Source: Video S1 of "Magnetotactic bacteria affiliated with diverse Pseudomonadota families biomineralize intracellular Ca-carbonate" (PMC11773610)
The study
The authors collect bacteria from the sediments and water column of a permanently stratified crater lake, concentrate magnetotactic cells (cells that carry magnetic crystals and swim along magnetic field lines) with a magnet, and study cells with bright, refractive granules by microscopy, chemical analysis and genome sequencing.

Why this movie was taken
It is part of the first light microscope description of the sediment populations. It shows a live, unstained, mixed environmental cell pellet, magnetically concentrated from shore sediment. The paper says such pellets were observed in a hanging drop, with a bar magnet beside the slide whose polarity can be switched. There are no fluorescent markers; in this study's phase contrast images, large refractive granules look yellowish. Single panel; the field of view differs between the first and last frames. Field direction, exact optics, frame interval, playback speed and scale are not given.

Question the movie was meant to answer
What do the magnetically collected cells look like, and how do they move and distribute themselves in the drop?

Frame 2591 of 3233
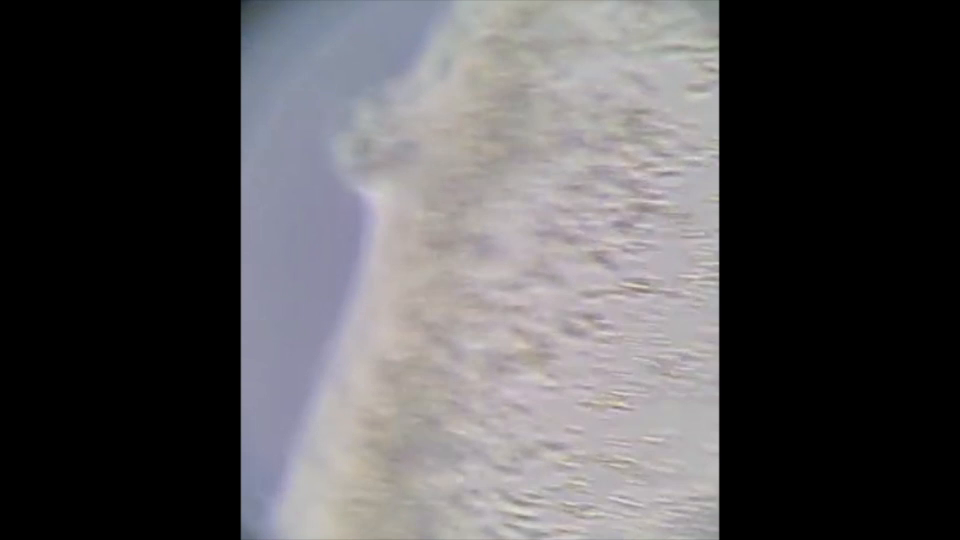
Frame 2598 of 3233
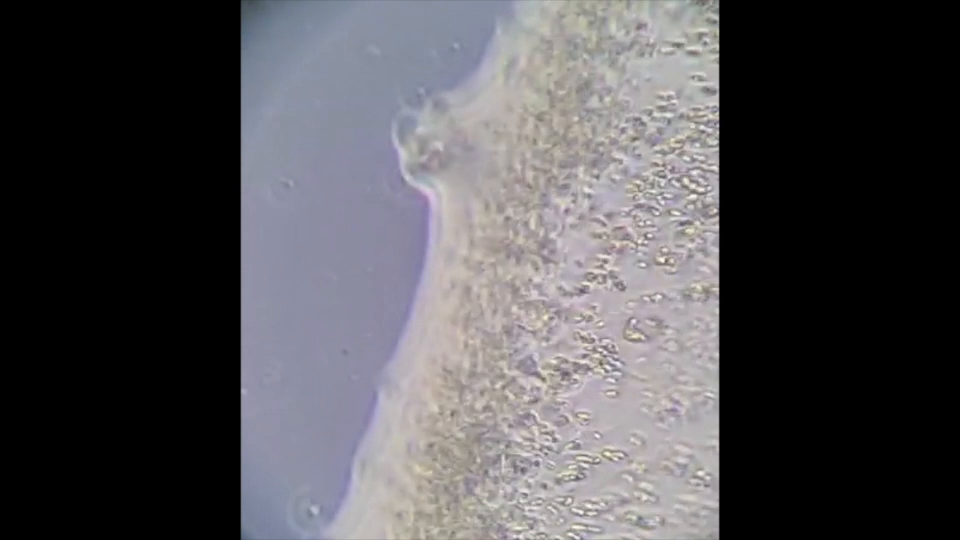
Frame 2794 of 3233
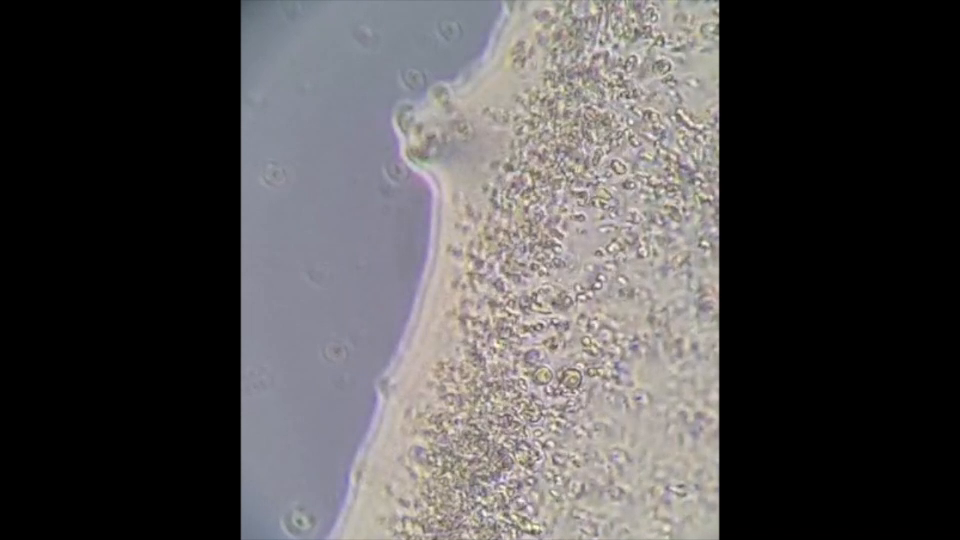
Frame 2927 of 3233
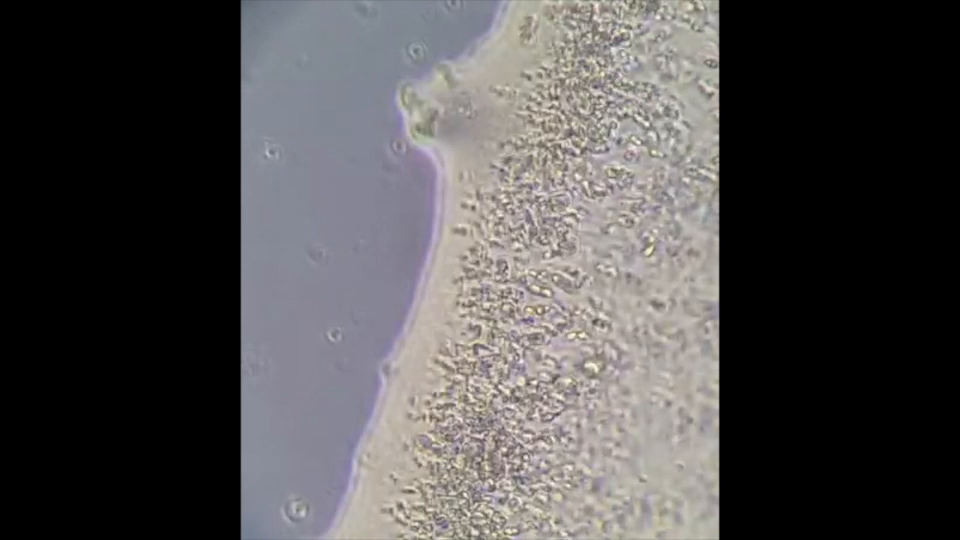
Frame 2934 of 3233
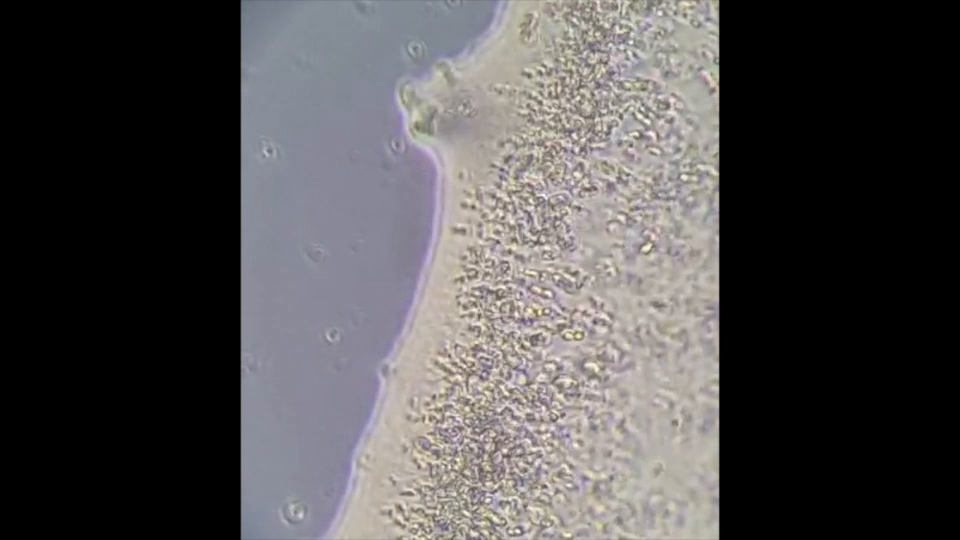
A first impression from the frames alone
A restless core behind a still front row. While focus and interface are steady, small cells deep in the belt change places within a few frames, but outermost cells, including one lying crosswise in the strip, keep their places. The same contrast appears at frames 1-64. Uniform flow or view drift cannot do this, because still and moving cells share one focal plane. One inference is that guided swimmers keep thrusting against cells jammed in the thin wedge, making a crowd with a solid-like rim and fluid-like core. Another is that the rim cells are dead or stuck to glass and the core is only Brownian. The background gives no reason for a mobility boundary inside the swarm.

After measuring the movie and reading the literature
Still edge cells, restless cells just behind
In one drop, the outermost bacteria along about three quarters of the filmed margin stay put while the crowd just behind rearranges, but part of the margin has no clearly still rim, and the film cannot tell whether the still cells are stuck, trapped in thin water or jammed.

What decides the cause is missing: the film has no known field switch, killed cells, thickness measurement or live/dead stain. What follows is therefore a description of one margin of one drop.

Magnetically collected bacteria pile up as a dense belt along the drop edge. The first reader saw outermost cells keep their places while those behind rearrange. This holds for most, not all, of the margin. Across five late windows, 41 of 56 margin bands had a still rim and a moving core at 24-frame lag; 714 of 905 rim patches were re-found against 351 of 1866 core patches, and all specks on the dry glass were re-found. The difference persists at 42 frames (rim 159/216, core 36/373) and less at 72 (73/114, 47/374). It survives matching for image contrast at the top and bottom of the view (0.80-0.86 against 0.42-0.43) but not in the middle third (0.53 against 0.45; in 2665-2689 the rim was no stiller there).

Other results narrow the claim. At y 260-339 only 0-55% of rim patches were re-found in 9 of 10 band-windows, and this stretch partly recovers later. The opening frames show the contrast in just 4 of 17 bands. The crosswise cell itself moved about a pixel in the first window. Focus and view change within the stated interval.

Retained rim features jitter 0.14-0.15 px, near the 0.10-0.11 px of glass specks, although only 57-66% of features nearest the edge were retained. The upper rim shifts with interface debris as the image scales. One large rim cell is recognisable after 300 frames. I infer local holding, by the water surface in the thin wedge or by sticking to glass, at about 0.55. Distance from the edge alone does not explain the patchiness; local slope or adhesion would have to vary, which was not measured.

A jam of live swimmers pressing outward remains possible (about 0.25). Core movements show little persistence, with weak persistence deeper in, and one window's drift toward the edge is not drift-corrected. So thrusting is neither shown nor excluded; nor is a Brownian core.

The paper reports aggregation at the drop edge, not a mobility boundary, in the passages and figures opened. The nearest known result is immobilisation of most bacteria in thin water films with swimmers nearby; glassy dense bacteria are also known. What is left is a modest new setting for a known kind of behaviour.

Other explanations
A. Live jammed rim pressed by magnetically guided swimmers, about 0.25. For: the paper says most magnetotactic bacteria aggregate at the drop edge; dense motile bacteria can become glassy; a patchy or changing front is also possible for a jam. Against: no consistent persistence of core displacement (u1.u2/u1.u1 -0.05 to 0.09 at 100-150 px); weak persistence 0.16-0.22 at 150-220 px in three of four windows. Mean normal displacement is -0.33 px per step toward the edge at 100-150 px in 2875-2917, but this value was not drift-corrected and the rim shows -0.21 too; near zero in other windows (all). So thrusting is not shown, nor excluded.
B. Dead rim with only Brownian core, about 0.1. Not excluded: little persistence. Against: nothing direct; the pellet is described as swimming.
C. Optics (overlapping layers, focus, density, compression), about 0.1 as the main cause. For: contrast matching fails at y200-400 and in the opening frames, and moving layers above or below the core could inflate its decorrelation. Against: large matched difference at top and bottom, specks all re-found, individual fixed and moving front cells resolved.

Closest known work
Nearest: PMC4725831 (opened in passages): >90% of Pseudomonas cells immobilised on wet porous ceramic with thin water films; viscous and capillary pinning forces proposed; others swim; swimming resumes on rewetting. Same: still and moving cells side by side, set by water geometry. Differs: rough ceramic, no drop margin, no magnetic crowd. What is left as new: only the description of a patchy still rim beside a rearranging core at the edge of one magnetotactic drop.
PMC11238424 (opened): dense motile E. coli become a glass. Differs: density driven, uniform chamber.
PMC6841940 (opened): magnetotactic bacteria accumulate at droplet poles and drive flows; no still rim in passages read.
PMC7419309 (opened): they accumulate at a wall, then form plumes.
PMC11773610 (source, opened): edge aggregation only.
PMC8786505 (opened): hanging-drop counts only.

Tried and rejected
Cell orientation from the structure tensor: axis swings 12 to 89 degrees with focus. Apparent loss of the top still rim in 2935-2959 by fixed correlation (0.00): a registration/scaling error, as local tracking re-finds the top rim moving with debris and per-band counts are 90-100%. Two-speck reference in 2719-2761: jumped, so those displacements are discarded and replaced by 14 specks. Stillness as a function of distance alone: contradicted. My earlier wording that the mobile gap is permanent was too strong: it partly recovers.

